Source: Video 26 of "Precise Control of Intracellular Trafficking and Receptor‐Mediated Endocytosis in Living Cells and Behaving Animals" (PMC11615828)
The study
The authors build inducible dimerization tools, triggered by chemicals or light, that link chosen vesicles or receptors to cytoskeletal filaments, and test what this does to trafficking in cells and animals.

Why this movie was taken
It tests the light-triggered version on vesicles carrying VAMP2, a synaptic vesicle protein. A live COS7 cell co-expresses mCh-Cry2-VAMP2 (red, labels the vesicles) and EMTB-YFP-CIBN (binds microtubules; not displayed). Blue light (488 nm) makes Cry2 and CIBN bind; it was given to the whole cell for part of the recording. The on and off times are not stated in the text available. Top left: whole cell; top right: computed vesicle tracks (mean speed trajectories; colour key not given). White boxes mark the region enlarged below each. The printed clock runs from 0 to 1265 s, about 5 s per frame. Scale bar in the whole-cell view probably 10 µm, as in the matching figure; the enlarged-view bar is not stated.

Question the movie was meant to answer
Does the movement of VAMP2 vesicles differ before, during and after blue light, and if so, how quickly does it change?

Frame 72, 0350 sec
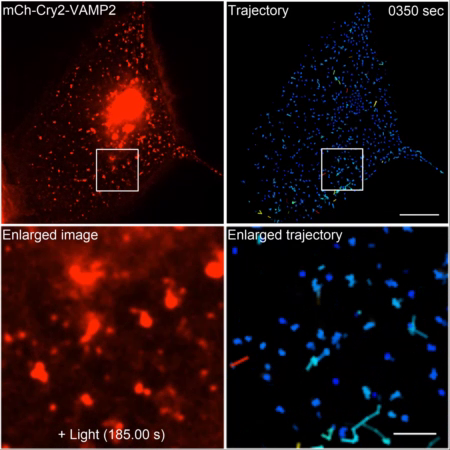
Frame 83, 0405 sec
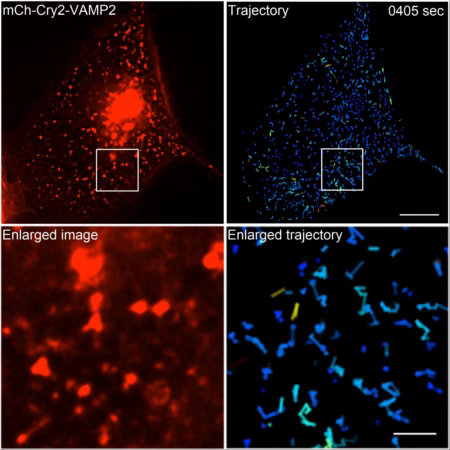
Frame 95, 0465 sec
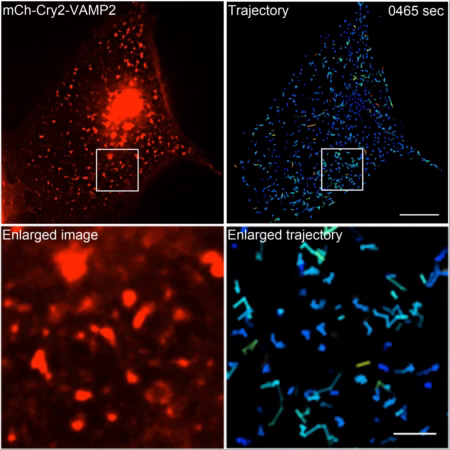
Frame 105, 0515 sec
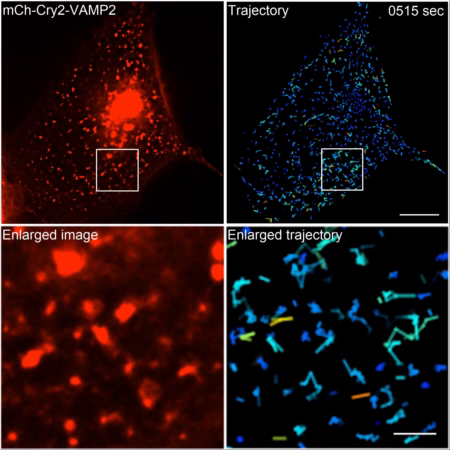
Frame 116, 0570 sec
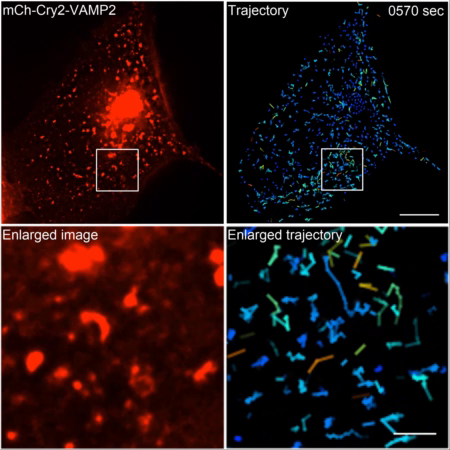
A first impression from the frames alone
Carriers loosen sooner than expected from the reported Cry2-CIBN lifetime, with an early step and a slower rise. Seen in the frames: after the label goes, the typical shift is already about 0.06 µm per 5 s in the first dark frames, against 0.04 µm in late light, and reaches about 0.08 µm by 480-515 s. Tracks open from compact spots into zigzags. Established knowledge: CRY2-CIBN dissociation takes about 5 min in other cells (PMC5309899). Inference: motors may free a carrier once links fall below a threshold, so function returns before the bonds are all gone. A gap or refocus at 365-370 s could create the first step, but not the continued rise after 405 s.

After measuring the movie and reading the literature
Vesicles regain movement within minutes after blue light
After the blue light goes off, vesicles that had been tied to microtubules move again over a few minutes, as the paper already reports, and the seemingly instant first step is hard to time because the movie hides a break in recording.

The tests that the mechanism needs, bond loss measured beside movement and weakened motors, cannot be run on these movies. The threshold idea is therefore untested.

What is seen: blue light ties VAMP2 vesicles to microtubules, and they move again when it stops. In this one cell the typical step is 0.435 px per frame before light, 0.194 in late light, 0.262 in the first four dark frames and 0.354 at plateau. Followed individually across the switch, 133 vesicles speed up 1.54-fold (CI 1.35-1.68), including 54 of stable brightness. Blur, contrast and localisation-error tests leave the rise in place. The observation is confirmed.

The timing is not secure. The clock advances 5 s from last lit to first dark frame, but the excess jump there is present in 3 of 3 light movies. In Video 22, outside the lit spot, where motion and contrast do not change, it equals 4-5 frames, about 20-25 s. Video 21 gives 4-7 frames. The VAMP2 movie gives 11-20, partly because focus or optics changed. A break in recording is the simplest reading (inference; no stated pause was found). Recovery during it would give a head start: 27% of the recovery in Video 21 and 43% in the VAMP2 cell.

Several results go against a break explaining everything. VAMP2 motion stays level over frames 76-91 before rising; early slopes are about half of what one exponential predicts, and one- and two-stage models fit equally well. Fig 5f, over six cells, shows a jump, a further climb within about 20 s, a shelf and then the slow rise. The lit spot of Video 22, about 11 spots, has a break but no clear step. I give about even odds that the break explains most of the step in this cell.

The paper already reports the result: half-time off 68.1 ± 15.2 s for VAMP2 and 68.8 ± 9.5 s for LAMP1, with Fig 5f plotting the curve. It does not discuss the step in the passages read.

The comparison with bond lifetime is loose. The ~5 min is for a different fusion in MDCK cells, and vesicle speed need not fall in proportion to bond number. Other work describes minutes-long recovery after CRY2 vesicle clustering and clusters that persist through avidity; neither measures cargo release.

Verdict: recovery is real and already in the paper; the sharpness of its first step is uncertain because of a probable recording break; the threshold mechanism remains open and unsupported.

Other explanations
1) Motor/link threshold (first reader). For: reported t1/2 off 68 s is shorter than ~5 min dissociation. Against or missing: no bond signal, no motor inhibition; the 5 min is another fusion in MDCK cells at plasma membrane or mitochondria. Untested; ~20%.
2) A genuine fast phase on switch-off (for example, pulsed light itself damping motion). For: Fig 5f step, climb and shelf over 6 cells; level frames 76-91. Against: weak in Fig 3b LAMP1, absent in Video 22's lit spot. ~30%. Unlit parts of Video 22 do not speed up at switch-off, but they were not illuminated, so this does not test it.
3) Focus or contrast alone. Both change in VAMP2, but brightness-matched, blurred, contrast-scaled and noise-subtracted tests keep the step, and Video 21 steps without contrast change. Different vesicles entering a new focal plane are covered only by the paired test. ~8%.
4) Authors' tracking error: rejected, independent tracking reproduces the change.

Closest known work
Nearest: PMC11615828 (source, opened): same recovery, half-time and plotted step. Left as new: only that the switch-off hides a recording break, a technical point; the threshold idea is untested.
PMC5309899 (opened): CRY2/CIBN dissociation ~5 min; different fusion, cell and readout.
PMC9763335 (opened): CRY2 vesicle clustering; behaviour recovers with tau 6.35 min; not vesicle speed or microtubule tethering.
PMC5601944 (opened): small CRY2 aggregates dissociate within 10 min, large persist 1 h; clustering, not cargo release.
Six searches gave no paper measuring cargo release against bond loss for this pair; that is a limited search.

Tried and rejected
Focus or contrast as sole cause: step survives blur, contrast scaling, brightness matching and noise subtraction. Drift: removed in linking. Compression spikes about every 50 frames and a duplicate frame exist but miss the switch. One- versus two-stage recovery: cannot be told apart by AIC in either movie. Enlarged-panel tracking agrees in direction but is noisy. Lit region of Video 22: only ~11 spots. Not possible here: bond loss, motor inhibition, gap-free recording.

